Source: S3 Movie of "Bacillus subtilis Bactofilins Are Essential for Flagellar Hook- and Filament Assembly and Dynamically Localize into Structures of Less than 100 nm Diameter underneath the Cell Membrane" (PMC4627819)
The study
The authors ask what two bactofilins, BacE and BacF, do in B. subtilis motility. They use gene deletions, stains for parts of the flagellum, and fluorescent fusions filmed in living cells to compare where bactofilins and flagellar proteins are and how they behave over time.

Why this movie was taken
It is a reference for the bactofilin movies. Cells of laboratory strain PY79, with bactofilin genes intact, express FliG, a component of the flagellar basal body, fused to YFP. The fusion is at the original fliG locus under a xylose-inducible promoter and is the cells' only FliG. Brightness reports YFP-FliG. One greyscale fluorescence panel; no labels, clock or scale bar in the frames shown. Cells of this strain may be single or joined in chains. Time-lapse imaging used 515 nm laser illumination; the related fast series in the paper used 0.2 s intervals, but the interval for this file is not stated separately. 41 frames.

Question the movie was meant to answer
How is YFP-FliG distributed in the cells, and does its position change, or not, over short times?

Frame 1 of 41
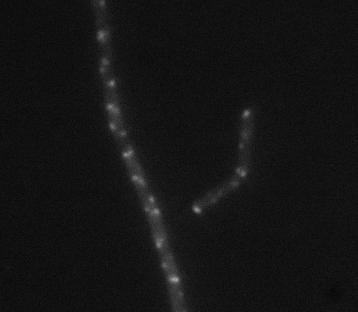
In these Bacillus subtilis cells, FliG is part of the rotor at the base of each flagellum. From other work, many FliG copies form a ring on the cytoplasmic face of the FliF ring in the membrane. MotA/MotB stators, held by the cell wall, push against FliG using proton flow, and the torque turns the hook and filament outside the cell. B. subtilis carries many flagella along its sides, so a cell should hold several basal bodies. YFP-FliG is the only FliG here, so a focus probably marks one basal body or a few too close to resolve, while unassembled protein should appear as haze.

Both states are present now. Discrete foci of unequal brightness stud the long filament, probably a chain of cells, often near its edges as expected for membrane-bound structures, over a weaker continuous haze that may also include out-of-focus foci. The shorter, bent filament, probably two or more joined cells, has bright foci at both free ends and at the bend, a possible cell junction, with fainter ones between.

The movie tests whether these assemblies stay in place over short times, as wall-anchored motors should, or move, giving a reference for bactofilin dynamics. One frame cannot tell.

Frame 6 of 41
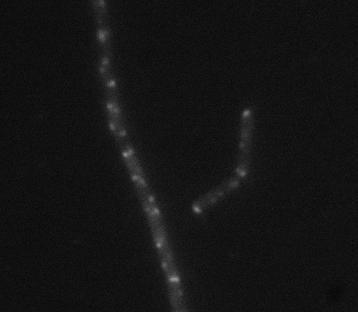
The bright FliG assemblies hold their places over these five intervals, about 1 s if the 0.2 s spacing applies here. Along the long filament the same foci, including closely spaced pairs, keep their order and spacing, and the short filament keeps its foci at both ends and at the bend. A free membrane protein would probably have wandered visibly in this time, so this fits FliG built into basal bodies whose rod passes through the thick cell wall. A large, slowly diffusing complex is not yet excluded.

Staying put does not mean the motors are idle: a rotor turning on its own axis is far too small for its rotation to show here.

The weaker signal between foci, clearest in the arms of the short filament, shifts in texture from frame to frame. Unassembled FliG diffusing there could do this, but so could camera noise. Overall signal dims slightly, probably YFP bleaching rather than FliG loss.

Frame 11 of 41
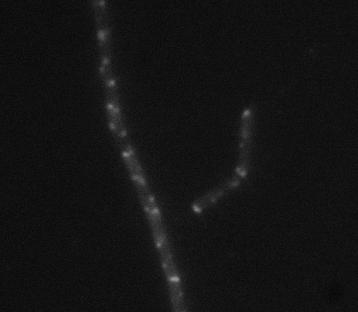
The FliG assemblies again stay put, now over ten intervals in all (about 2 s if 0.2 s applies). The closely spaced pairs in the long chain neither merge nor separate, and near its lower end the brightest spot, a short bar lying across more than half of the chain's width, keeps its shape. Random drift should add up with time, so this longer stillness further weakens the idea of slowly diffusing complexes and favours anchoring in the wall. No focus clearly appears or disappears; exchange of single FliG subunits within a ring would be invisible here.

The foci at the free ends of the short filament need caution. In other work, flagella are characteristically absent from B. subtilis poles (PMC12327844), so these could be motors close to the pole, or possibly clumps of the xylose-induced fusion, which would also stay still. Stillness alone cannot separate them.

The weak signal between foci still fluctuates without a trackable path, so it gives no clear evidence of moving FliG.

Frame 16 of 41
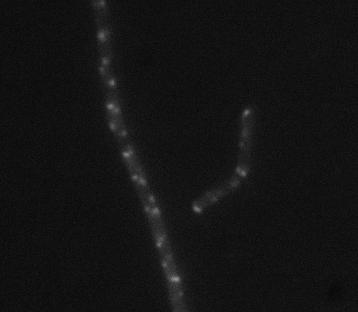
The FliG assemblies remain fixed through fifteen intervals in all (about 3 s if 0.2 s applies). In the middle of the long chain, one elongated patch now reads more clearly as two neighbouring foci, but neither travels, so this is probably noise or a slight focus change around two existing basal bodies rather than one assembly splitting.

The foci keep their irregular spacing along the chain, and neighbours show no shared drift along or around the cells. That argues against their being carried by a moving scaffold, at least at this timescale, and fits each basal body being held separately by the wall. In other work, FlhF and FlhG set where B. subtilis basal bodies form; here we see only the finished pattern, and without visible cell boundaries we cannot count motors per cell.

The weak signal between foci still flickers without a trackable path.

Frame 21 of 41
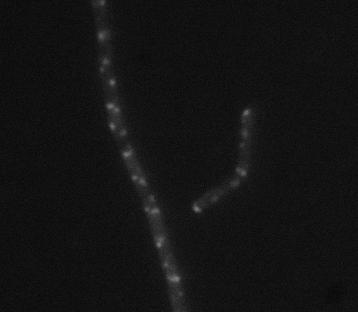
The FliG assemblies stay fixed through twenty intervals in all (about 4 s if 0.2 s applies), and the double focus at the bend of the short filament keeps its spacing and orientation, as expected if each basal body is held by its own passage through the wall.

Their brightness, however, now changes in opposite directions. The bar-shaped focus near the lower end of the long chain dims at its peak while one focus higher in the chain sharpens. In the upper arm of the short filament, a faint spot that was blurred into the haze at frame 16 also stands out more clearly, at about the same place. Bleaching would dim everything, so it cannot explain the gains. A small focus change is more likely: basal bodies sit all round a cylindrical cell, and those at one depth sharpen as those at another blur. I would therefore not call the faint spot a new motor assembling. Some of the earlier flicker may come from such dim, stationary assemblies, while the rest could still be unassembled FliG.

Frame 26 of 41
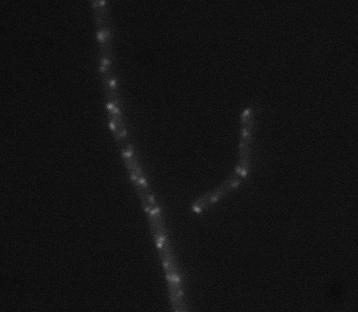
The FliG assemblies still hold their positions, now through twenty-five intervals (about 5 s if 0.2 s applies), but which of them stand out is changing along the long chain. The bar-shaped focus near its lower end, the brightest at the start, has spread into a weaker, uneven patch. In the mid-chain pair that resolved at frame 16, the dominant member fades and its neighbour takes over, while the pair above the bar becomes more distinct.

This could look like FliG leaving one motor and joining another, but the bar's light mainly spreads out rather than disappearing, and gains and losses occur together in both filaments. A continuing focus change, or a slight roll of the cells, probably explains it better.

The dim assemblies fit this too. In the lower arm of the short filament, a faint focus stands out better than at frame 21, at the same place, while in the upper arm a faint spot nearer the bend sinks back into the haze. The lower-arm focus supports a dim, stationary assembly; the upper-arm spot may be a weak basal body near the detection limit or a chance peak. I see no motor being built or lost.

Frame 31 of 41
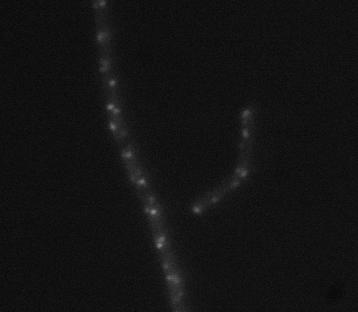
The FliG assemblies remain anchored through thirty intervals (about 6 s if 0.2 s applies). In the long chain, neighbouring foci keep their order and spacing, including the tight pair just below its brightest mid-chain cluster, now clearly two foci. That is still what basal bodies held in the wall should do.

Brightness keeps changing unevenly while position does not. The bar near the lower end of the chain has become a dull patch, although since frame 16 its total light has fallen only slightly more than that of the chain nearby, and much less than its peak: most of its FliG is still there but blurred. In the short filament, the upper-arm focus next to the free end, which has been strengthening since about frame 16, is now clear, whereas the foci at both free ends and at the bend look weaker or less sharp. Bleaching can explain dimming but not the gain. A focus change, favouring motors at one depth over others, probably explains both. FliG joining one ring is unsupported: in B. subtilis, the neighbouring rotor protein FliM showed no detectable exchange between basal bodies (PMC12153297). The persistence of the upper-arm focus at one place supports a real, stationary assembly there.

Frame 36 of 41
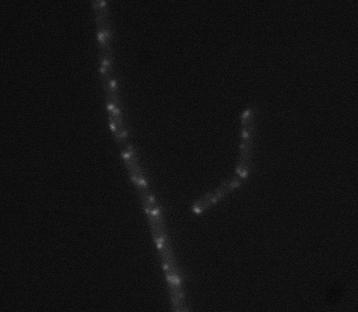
The FliG assemblies keep their places through thirty-five intervals (about 7 s if 0.2 s applies), still as expected for basal bodies held in the wall. The tight pairs in the long chain and the double focus at the bend neither close up nor separate by more than blur can explain.

The brightness changes now partly reverse, in both filaments together. The focus at the lower free end of the short filament is sharper again after weakening at frame 31. In the long chain, the dull patch that replaced the bar regains a little contrast, while the mid-chain focus that had taken over from its neighbour weakens. A partial recovery shared by separate cells argues against FliG having left these motors and favours the focus swinging part of the way back.

The lower-arm focus, clear at frame 31, sinks almost into the haze by frame 35 and is only faintly visible now. In the upper arm, a faint spot nearer the bend shows again. If this is the spot that faded at frame 26, its return to one place makes a dim, stationary assembly more likely than a chance peak, though it remains near the detection limit.

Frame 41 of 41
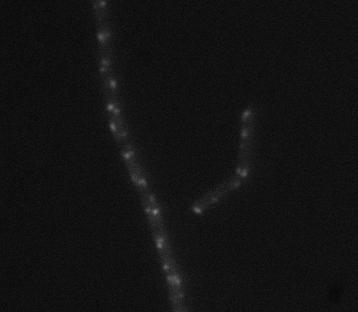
The FliG assemblies stay fixed to the end, through all forty intervals (about 8 s if 0.2 s applies). At that spacing, even a slow membrane complex diffusing at 0.01 µm²/s would typically wander about half a micrometre, more than half a cell width. Instead, well-resolved foci end within about a tenth of a cell width of where they began, part of it a slight shared drift. This is the strongest case yet for basal bodies anchored in the wall, though rods and filaments are not visible, and clumps at the free ends remain possible. It agrees with other work, in which about 95% of tracked B. subtilis basal bodies were stationary (PMC12153297).

The faint upper-arm spot nearer the bend fades into the haze again, so it stays unresolved, while the lower-arm focus is still faintly visible in place. The former bar remains a dull, uneven patch, probably two or more neighbouring assemblies out of focus.

So YFP-FliG sits in many stationary foci over weaker haze, with no clear assembly, loss or directed travel: a static reference for bactofilins. Slower displacement, as cells grow over minutes, and exchange of subunits within rings remain untested.

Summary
FliG is the rotor protein on which the stators push to turn each flagellum. In other work, the basal body holding it crosses the membrane and thick wall, with about 26 per B. subtilis cell (PMC12327844). Here, YFP-FliG forms many unequal foci along a long filament, probably a cell chain, and a shorter bent one, over weaker haze (frame 1). The resolved foci keep their order and stay within about a tenth of a cell width through frame 41: forty intervals, about 8 s if 0.2 s applies. Closely spaced pairs neither merge nor separate, as expected of wall-anchored motors; rotation itself would be invisible.

Brightness varies without travel. Overall signal declines by about a third, probably through bleaching. On top of this, from about frame 16 to 31, some foci lose contrast while others gain it in both filaments: the brightest one, a bar near the lower end of the chain, spreads into a dull patch, one member of a mid-chain pair fades as the other brightens, and an upper-arm focus of the short filament emerges as its free ends weaken. Part of this reverses by frame 36. Such a shared time course, with light spreading rather than vanishing, points to a focus change or slight roll rather than FliG exchange. No motor was clearly built, lost or moved.

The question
YFP-FliG sits in many discrete foci spread along the filaments, often near their edges, at the short filament's ends and bend, and over weaker haze (frame 1). The resolved foci do not visibly change position: frames 1, 11, 21, 31 and 41 show the same arrangement. By contrast, in the study's movie of YFP-BacE, bright foci come and go or shift between successive frames, so this kind of imaging can show movement when it happens, although frame intervals may differ. The movie answers both parts clearly for bright foci over its short span, though seconds depend on the unstated interval. It answers only partly for dim foci, haze and foci that blur, where movement could hide. It does not show whether every focus is a working motor, how many each cell holds, or whether single FliG subunits exchange.

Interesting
1. Bright foci lie at both free ends and the bend of the short filament. They could be motors near poles and a cell junction, or clumps of induced fusion. Their position is clear, their identity uncertain. Membrane and hook or filament stains, plus lower xylose, would separate these.

2. Foci differ in brightness throughout. This could mean unresolved neighbouring motors, incomplete rings or different depths. Depth probably contributes: the ranking of foci changes between frames 16 and 31 while their places do not, and the bar breaks up into what may be two or more neighbours. Super-resolution in three dimensions, with counting of YFP bleaching steps in dim foci, would test it.

3. Haze between foci falls by about a third over the movie, while a typical focus loses little of its contrast above it; some foci, including the brightest at the start, lose more than half. The haze may include unassembled FliG, out-of-focus motors or autofluorescence that bleaches. I am unsure, since focus probably also shifted. Unlabelled cells would measure autofluorescence; a strain lacking FliF, the ring that holds FliG, would show unassembled protein. Bleaching one focus and watching for recovery would test whether a free pool feeds the rings; for FliM, another rotor protein, no recovery was seen (PMC12153297).

